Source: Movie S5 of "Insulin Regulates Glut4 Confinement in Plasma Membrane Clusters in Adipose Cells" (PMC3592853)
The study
The authors isolate primary adipose cells from rat epididymal fat, transfect them with tagged GLUT4, and use TIRF with single-molecule (FPALM) imaging at 37°C to follow how GLUT4 is organised and moves in the plasma membrane, with and without insulin.

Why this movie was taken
It is one of the single-molecule recordings made to follow individual GLUT4 molecules together with the bulk GLUT4 distribution. Cells co-express HA-GLUT4-EOS (photoswitchable from green to red by 405 nm light) and HA-GLUT4-GFP. Two views of the same region are side by side. Left, green: conventional TIRF of HA-GLUT4-GFP plus non-activated HA-GLUT4-EOS; bright puncta are GLUT4 clusters. Right, red: sparsely activated single HA-GLUT4-EOS molecules. The white circle marks the same cluster site in both panels; the white arrow indicates one GLUT4 molecule. Whether this cell had insulin is not stated. Frames are 0.2 s apart, with a printed clock from 0.0 to 32.6 s. Scale bar 2 µm.

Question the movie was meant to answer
How does an individual GLUT4 molecule move in the plasma membrane relative to a GLUT4 cluster, and does its motion change over time?

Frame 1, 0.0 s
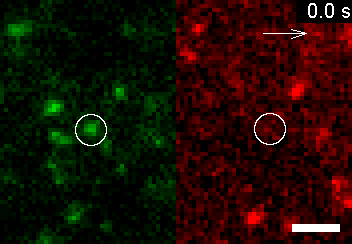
GLUT4 carries glucose across the fat cell's plasma membrane, and its number there limits uptake. In adipose cells generally, most GLUT4 is held in intracellular vesicles until insulin signalling through PI3-kinase and Akt promotes their fusion with the surface. The delivered transporters may disperse as monomers or stay together in clusters, some associated with clathrin, and endocytosis later retrieves them. The experiment asks how these pools exchange: HA-GLUT4-GFP plus unconverted EOS shows the bulk distribution, while sparse photoconverted EOS reports individual transporters.

At this moment GLUT4 is unevenly distributed, with discrete clusters, including the circled one, standing above a dim, diffuse signal that probably includes dispersed transporters. TIRF reaches roughly 100 nm or more into the cell, so some puncta could be vesicles docked just beneath the membrane. No clear single molecule occupies the circled cluster; only weak, background-level signal is present, which means no bright converted EOS there, not that GLUT4 is absent. Several activated molecules are visible elsewhere. The arrowed one lies about 4 µm from the cluster and is barely distinguishable from background, perhaps because it moves during the exposure. One frame cannot tell whether it is diffusing or held, and the cell's insulin state is unknown.

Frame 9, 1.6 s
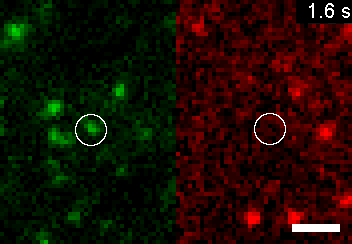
GLUT4 shows two kinds of behaviour in the same patch of membrane: some molecules stay put while at least one wanders. The molecule that was marked at the start is probably the one that shifts about 0.9 µm toward the circled cluster's level by 0.6 s. It stays compact there until about 1.0 s, then spreads into a faint patch roughly 0.7 µm away and nearly 3 µm from the cluster. Steps this size would suit lateral diffusion of a few tenths of µm²/s. Each frame blends about 0.8 s of motion, so a compact spot turning blurred would fit a brief slowdown followed by release. The molecule is so faint, however, that its identity across the gaps is uncertain.

Two neighbours do not travel. A brighter one holds its position over a bulk cluster 1.9-2.0 µm from the circle while dimming by about a quarter, as if tethered or confined. A second, 2.2-2.3 µm from the circle, brightens at nearly the same place over a faint bulk punctum. Another, beside the circled cluster, appears briefly and is lost, through bleaching, blinking or rapid movement. The circled cluster persists without a clear activated molecule, though the bulk view seems to refresh only once here, so its short-term dynamics are unresolved.

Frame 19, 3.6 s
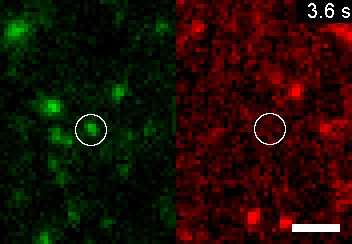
GLUT4 molecules that hold still sit mostly at clusters, which suggests that clusters, or the structures under them, retain transporters. Activated EOS molecules stay fixed at the sites of at least two bulk puncta away from the circle. At a third, about 1.9 µm from the circled cluster, the tethered neighbour fades to about a third of its starting brightness by 2.4-2.6 s, then recovers at the same site from 3.0 s and is bright again by 3.6 s. Blinking of one retained molecule would explain that most simply, although replacement by a newly converted one would look alike. Another shifts about 0.4 µm by 2.6 s onto a faint punctum and stays, though the scale bar partly hides it. The stationary molecule 2.3 µm from the circle dims and blurs after 1.8 s without leaving its site.

The faint patch that may be the followed molecule drifts about 0.7 µm toward the circled cluster, to roughly 2.2 µm away, consistent with a random walk as much as directed travel. It passes within about 0.9 µm of the third cluster and remains separate from the molecule there. The circled cluster persists and captures no visible molecule.

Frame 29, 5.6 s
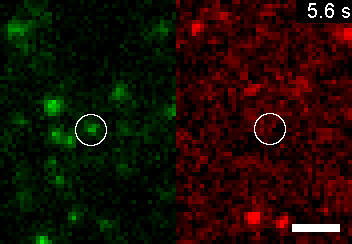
The followed GLUT4 molecule keeps wandering, while retention at the third cluster looks less secure. The faint probable followed molecule pauses about 2.2-2.3 µm from the circled cluster at 3.8-4.8 s, with no bulk punctum beneath it, so chance slow motion or an unlabelled barrier is possible. It then moves about 0.9 µm sideways by 5.6 s, ending about 1.8 µm from the circle. A further step without a steady heading suits a random walk.

The activated signal at the third cluster, about 1.9 µm from the circle, stays sharp until about 4.2 s, then weakens and becomes a diffuse patch by 5.6 s, while the bulk cluster persists, though dimmer. A transporter leaving its hold would look like this, but that signal has faded and recovered before, and movement deeper beneath the membrane could look alike.

A separate molecule, seated 2.3-2.5 µm from the circle since the start, stays within about 0.2-0.3 µm until 5.2 s, then dims and spreads. Its faint bulk punctum is at background when the bulk view refreshes at 4.8 s, so a weak confinement site is possible. By contrast, molecules at two distant puncta remain fixed, so retention times differ. The circled cluster persists without visibly capturing an activated molecule.

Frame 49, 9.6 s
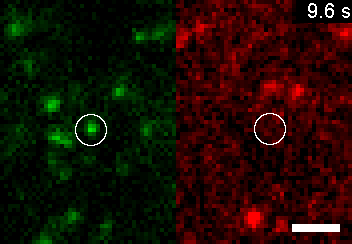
The followed GLUT4 molecule probably meets a retained one without being captured. The wanderer stays 1.6-1.8 µm from the circled cluster until about 6.8 s. Signal appears about 1.1 µm away, toward the third cluster, from 6.4 s and continues alone after 7.0 s. This could be one fast step blurred over about 0.8 s, or a second molecule taking over the track. The signal reaches about 1.5 µm from the circle by 7.8 s, turns toward the third cluster and joins the molecule there at 8.2-9.0 s. The two then resolve about 1.1 µm apart by 9.6 s. This suits a brief encounter without capture, though exchange of identities cannot be excluded. The third cluster's signal has sharpened again, weakening the case that its molecule left earlier.

The separate molecule 2.3 µm from the circle sharpens in place by 6.6-7.0 s and stays there until 9.2 s, so its earlier spreading was not a clear departure. Its bulk punctum is clearer from 7.2 s, consistent with a small retention site. By 9.6 s its activated signal has largely faded while the punctum remains, through release, blinking or bleaching.

One distant molecule stays fixed; its neighbour dims although its cluster persists. The circled cluster still holds no clear activated molecule.

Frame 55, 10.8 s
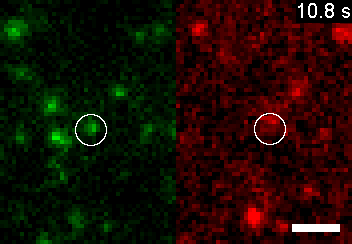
A mobile GLUT4 molecule has probably reached the circled cluster, the first visible arrival there. The transporter that separated from the third cluster's signal starts about 1.8 µm from the circle's centre. It moves to about 1.3 µm by 10.2 s while staying fairly compact, blurs across the circle's edge by 10.6 s, and lies within about 0.3-0.4 µm of its centre at 10.8 s, close to the bulk punctum. About 1.4 µm in 1.2 s needs no motor, because diffusion at a few tenths of µm²/s could cover it. The arriving signal is still broad, so capture is not yet shown.

This wanderer is probably the molecule marked at the start. Its faint track can be followed nearly without a break, but the sudden step near 6.4-7.0 s and the encounter at 8.2-9.0 s leave identity uncertain.

The third cluster's activated signal loosens near 10.4 s and partly resharpens, suggesting limited local mobility or blinking. A distant molecule remains fixed at its punctum. The circled bulk cluster persists but looks dimmer after refreshing.

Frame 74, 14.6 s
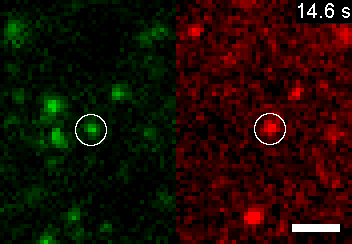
The circled cluster now appears to have captured the wandering GLUT4 molecule. Its activated signal, still broad at 10.8 s, is more compact by 11.4 s and stays within about 0.2-0.3 µm of the bulk punctum through 14.6 s. At a few tenths of µm²/s, free diffusion over those 3 s would typically carry it 1.5-2 µm, so its mobility has dropped sharply. The sharper signal fits this, since a slower molecule smears less during each exposure, although replacement by a newly converted molecule cannot be excluded. Binding to other cluster proteins, a clathrin scaffold or a cortical barrier could hold it; these frames cannot distinguish them, and nothing yet shows internalisation.

The third cluster's activated molecule vanishes at 12.8 s and reappears at the same site by 13.4 s, which suggests blinking rather than exit. A signal also marks the site 2.3 µm away again, so the fading at 9.6 s need not have meant release; by 14.6 s it is broader and about 0.3 µm farther out, perhaps loosening.

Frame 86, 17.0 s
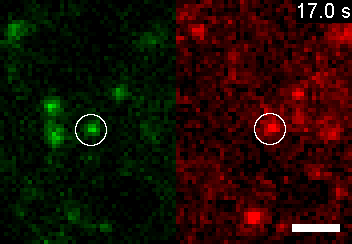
The circled cluster probably still holds its captured GLUT4 molecule, about 6 s after arrival. The activated signal falls to a little under half its earlier brightness at 15.4-15.8 s, without reaching background, then recovers by 16.2 s within about 0.2 µm of the same spot. Because each frame blends about 0.8 s, a dark interval of roughly 0.4 s would produce this. EOS-type proteins blink (for mEOS3.2, PMC7536177), which explains it most simply, though a brief dip deeper under the membrane would look alike. The bulk punctum persists and the signal returns, so internalisation is not supported.

The third cluster's molecule likewise weakens and resharpens in place by 16.6 s. A separate molecule appears at 16.2 s about 1.5 µm from the circled cluster. A blurred signal then lies between the circled and third clusters, consistent with diffusion past both without capture.

The transporter that seemed to be loosening stays compact about 2.7-2.8 µm from the circle for roughly 2 s, then broadens. This suggests renewed confinement slightly farther out rather than free release, even as its faint bulk punctum disperses.

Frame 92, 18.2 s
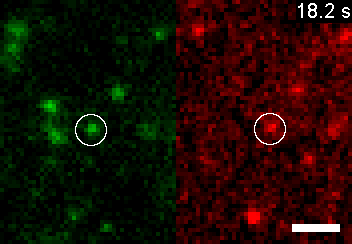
The circled cluster still holds its GLUT4 molecule, now more than 7 s after arrival. The activated signal is present throughout and shifts only about 0.1 µm, staying on the bulk punctum as it dims slightly. This strengthens the case for retention, although fluorescence alone cannot guarantee it is the original molecule.

The transporter about 2.6 µm away also remains confined: its signal wanders locally, sharpens at 18.0 s and broadens again. When the bulk view refreshes, a faint punctum is visible about 0.2 µm from it, so my earlier reading that this site was dispersing now looks doubtful. The third cluster's molecule likewise moves no more than about 0.2 µm.

The blurred signal between the circled and third clusters fades by 17.4 s without visible capture. Another spot becomes compact about 2 µm from the circle by 18.2 s with no clear bulk punctum, perhaps a brief slowdown or new activation. A second distant bulk punctum has also appeared beside an existing one, through vesicle approach or local regrouping.

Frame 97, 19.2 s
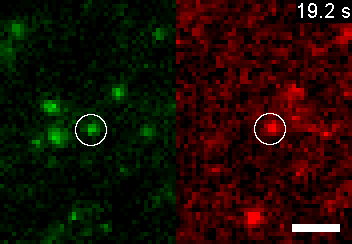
The circled cluster still holds its GLUT4 molecule, now more than 8 s after arrival. The activated signal brightens and sharpens from 18.6 s and stays within about 0.1 µm of the bulk punctum, as expected for an immobile transporter whose photons fall on one spot, though blinking or a slightly shallower depth could add to the change.

The transporter farther out moves about 0.3 µm inward, reaching roughly 2.35 µm from the circle by 19.2 s, where it coincides with a bulk punctum that has become more compact on refresh. Local wandering around a small retention site would explain this. By contrast, the third cluster's molecule dims at 18.4 s, returns, then broadens. A diffuse signal appears between it and the circle from 18.8 s, probably a second mobile transporter or the same one loosening.

The compact spot 2 µm out disperses, supporting only a brief slowdown, or bleaching. One distant molecule stays fixed, while another fades from a persisting cluster. A small bulk punctum emerges left of the circle, by local regrouping or vesicle approach.

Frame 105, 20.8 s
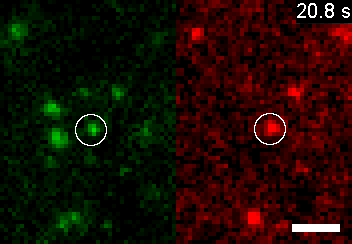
The circled cluster still holds its GLUT4 molecule, now about 10 s after arrival. The activated signal weakens slightly at 19.4-19.8 s, then brightens through 20.8 s while staying within about 0.1-0.2 µm of the bulk punctum. Stable retention with photophysical or depth fluctuation would explain this, although a second transporter joining is possible.

The activated signal ends elsewhere: the molecule about 2.35 µm away stays compact to 20.0 s, then drops quickly and is gone by 20.8 s. Its bulk punctum is somewhat weaker at the 20.4 s refresh but still there. The molecule therefore bleached, blinked off or escaped while its site persisted, as it also went dark at 9.6 s with the punctum in place, and nothing here requires the site to have disassembled or been internalised.

The third cluster's molecule resharpens in place from 19.8 s, as the diffuse signal between it and the circle disappears. The earlier broadening therefore probably came partly from a passing transporter. The distant molecule that had faded returns at its persisting cluster, so that loss was probably blinking, or a replacement molecule was activated there.

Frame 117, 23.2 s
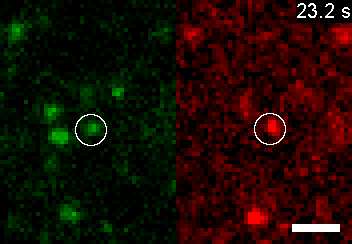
The circled cluster still holds its GLUT4 molecule about 12 s after arrival, while the third cluster, 1.9 µm away, seems to be losing its grip. The circled activated signal dims at 21.2-22.0 s, then sharpens by 22.4 s, staying within about 0.1-0.2 µm of the persisting bulk punctum. Photophysical fluctuation or slight local motion would explain that better than exit and recapture.

The third cluster's molecule broadens from 21.6 s and by 23.2 s is only a diffuse patch, although its bulk punctum remains. This suits release into faster diffusion, but that signal has recovered before, so departure is not established.

Another transporter, fairly compact about 2.2 µm from the circle at 21.6-22.4 s, may be the one that smears to about 1.5 µm away by 23.2 s. A weak molecule about 2.2 µm away on the opposite side dims to about half by 22.8 s over a bulk signal barely above background. The punctum 2.35 µm from the circle, whose activated molecule was lost near 20.6 s, fades at 21.6 s and is gone at the 22.8 s refresh, so the site outlasted that molecule's signal. One distant molecule stays fixed even as its paired bulk puncta become one, so retention can survive local reorganisation; another spreads over its persisting cluster.

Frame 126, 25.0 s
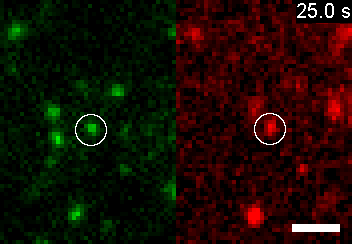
The circled cluster still holds its GLUT4 molecule about 14 s after arrival. The activated signal stays within about 0.1-0.2 µm of the bulk punctum, bright to 24.0 s and then dimmer. The bulk cluster looks brighter at the 24.0 s refresh, so nothing suggests removal; blinking or a small depth change could explain the dimming.

A passing transporter shows that slowing is not always capture. The molecule smeared 1.5 µm away sharpens by 23.6 s, lingers at 1.4-1.5 µm until 24.4 s as it weakens, then spreads to about 1.1 µm by 25.0 s. No clear bulk punctum underlies this pause, so a transient barrier or chance slow motion is possible.

The third cluster persists with only weak, diffuse activated signal, strengthening the case for its molecule's release or bleaching. Another molecule sharpens about 2.8 µm out, perhaps newly converted, while a weak one appears over a faint bulk punctum 2.1 µm away. The bright distant molecule stays fixed as its cluster compacts.

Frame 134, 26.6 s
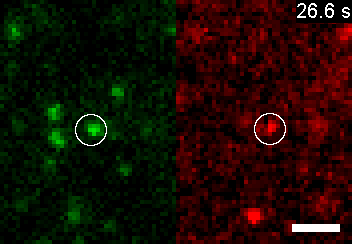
The circled cluster still holds its GLUT4 molecule, nearly 16 s after arrival, while another transporter probably touches its edge without being captured. The faint wanderer moves from about 1.1-1.2 µm to roughly 0.8 µm from the circle's centre by 25.8 s. It is then barely detectable, and a weak patch lies about 1 µm away on the left side by 26.4 s. The track is too faint to be secure, but it suits diffusion past a site that does not trap every molecule nearby. The retained molecule broadens slightly during this approach, then is compact and dimmer. The bulk punctum brightens at the 26.4 s refresh, which argues against internalisation.

About 2.8 µm out, the compact molecule weakens at 25.6 s and disappears by 25.8 s. A diffuse signal appears about 2 µm from the circle by 26.4 s, perhaps the same molecule released and moving, or a different one. The third cluster persists, but its last weak activated signal is lost. The bright distant molecule stays fixed even as its bulk cluster dims and spreads, so retention does not simply follow local GLUT4 abundance.

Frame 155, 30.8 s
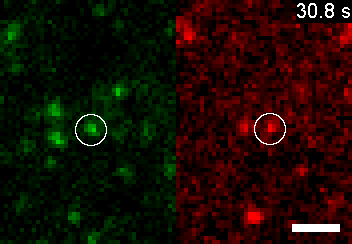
The circled cluster still holds its GLUT4 molecule about 20 s after arrival, while a second transporter probably crosses or touches it and then moves slowly along its border. The retained signal dims at 27.2 s, recovers, and stays close to the bulk punctum, which dims at the 27.6 s refresh but persists. At 28.4-29.2 s faint activated signal extends about 1 µm to one side of the retained spot and about 0.5 µm to the other. Each frame blends about 0.8 s, so a mobile transporter crossing the cluster would look like this. A faint signal then lies 0.8-1.1 µm from the cluster's centre from 29.4 s, on the side away from the third cluster, becoming compact by 30.8 s. This suits a transporter that met the cluster and moved off without staying, although it could be the earlier wanderer, a molecule released from the cluster itself, or a newly converted one. No clear bulk punctum underlies it, so its slowing need not mean capture by a cluster.

The third cluster, apparently empty at 26.6 s, has activated signal at 28.0 s and a compact spot at 28.8 s, lost by 29.4 s. A brief visit or blinking would explain that. Another molecule sharpens over the bulk punctum 2.1 µm away, and the bright distant one stays fixed.

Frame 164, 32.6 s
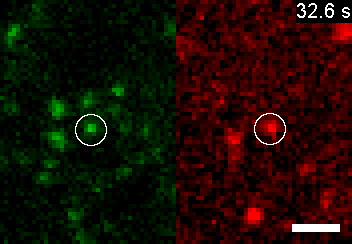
The circled cluster keeps its GLUT4 molecule to the end of the recording, nearly 22 s after arrival. The activated signal brightens by 31.2 s and stays within about 0.1-0.2 µm of the bulk punctum, which persists, so nothing here suggests release or internalisation.

The transporter beside it loosens instead. It is compact about 1.1 µm away until 31.2 s, smears at 31.4-32.0 s, and sharpens about 1.6 µm out by 32.4 s, close to a neighbouring bulk cluster. It may be entering a second cluster, but the signal is still elongated, so capture is not established. Small bulk puncta appear nearby at the 32.4 s refresh, through local regrouping or vesicle approach. The bright distant molecule stays fixed.

Overall, the likeliest reading is a molecule that diffused, reached a cluster and was then held, while others passed by. Its identity across gaps is uncertain, and without the insulin state these dwell times cannot be tied to hormone action.

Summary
GLUT4 lets glucose enter the fat cell, and in adipose cells generally insulin raises its number at the surface. Here GLUT4 sits in clusters above a dim background, and individual transporters alternate between wandering and being held. At 0.0 s the circled cluster contains no clear activated molecule. The faint marked molecule wanders about 3 µm from it at 1.6 s, 2.2 µm at 3.6 s and 1.8 µm at 5.6 s. At 9.6 s the probable same wanderer lies 1.7-1.8 µm away, near a molecule held at a third cluster. It reaches the circle by about 10.8 s, becomes compact by 11.4 s, and an activated signal then stays within 0.1-0.3 µm of the bulk punctum to 32.6 s, nearly 22 s, with one dip to a little under half brightness near 15.4-15.8 s that is probably blinking. The third cluster's signal, present from the start with dips and recoveries, becomes diffuse by 23.2 s and is absent at the end, though its bulk punctum persists, so its molecule left or bleached. A distant molecule stays at its cluster throughout. Other transporters pass the circle without visible capture. Retention probably reflects binding or a local scaffold, but neither is labelled.

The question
A GLUT4 molecule probably changes from lateral diffusion to confinement when it reaches a cluster. The approach at 9.6-10.8 s covers about 1.4 µm in 1.2 s, which diffusion at a few tenths of µm²/s could explain; averaged over the whole approach, pauses included, the motion is slower, roughly 0.1 µm²/s. From 11.4 s the signal is nearly immobile, its position scattering by only about 0.03 µm, as at 18.2, 23.2 and 32.6 s. Each frame blends about 0.8 s of motion, so event times are good only to that. The movie answers the question partly. Slowing at the cluster is well supported. The faint track from the arrowed molecule to the captured one is nearly continuous, but a sudden step near 6.4-7.0 s and a close encounter at 8.2-9.0 s leave identity uncertain, and a newly converted molecule could have replaced it. Release of the retained molecule was not seen.

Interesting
First, capture appears selective: faint transporters approach to about 0.7-1 µm of the circle (25.0-26.4 s) or seem to cross it (28.4-29.2 s) without staying. Binding sites may be few, or encounters may often fail. Confidence is low to moderate. Measuring capture probability against approach distance over many tracks would test this.

Second, retention does not simply follow GLUT4 abundance: the distant molecule stays fixed while its bulk cluster dims and spreads (18.2, 26.6 s). An underlying scaffold, perhaps clathrin, could hold it. Confidence is moderate for the observation, low for the cause, because this bright signal never goes dark and may not be one molecule. Labelled clathrin and its acute inhibition would test this, with fixed beads to exclude a stationary contaminant.

Third, a small site about 2.35 µm from the circle keeps drawing activated signal although its bulk punctum comes and goes. The signal goes dark at 9.6 s and returns, then is lost near 20.6 s while the punctum is still present, and the punctum itself fades only by 22.8 s. A persistent weak trap beneath a fluctuating cluster could explain this, as could blinking and bleaching over a dim cluster. Confidence is low, because the bulk view refreshes only every 1.2 s. Faster two-channel imaging with a pH-sensitive GLUT4 tag could separate these.

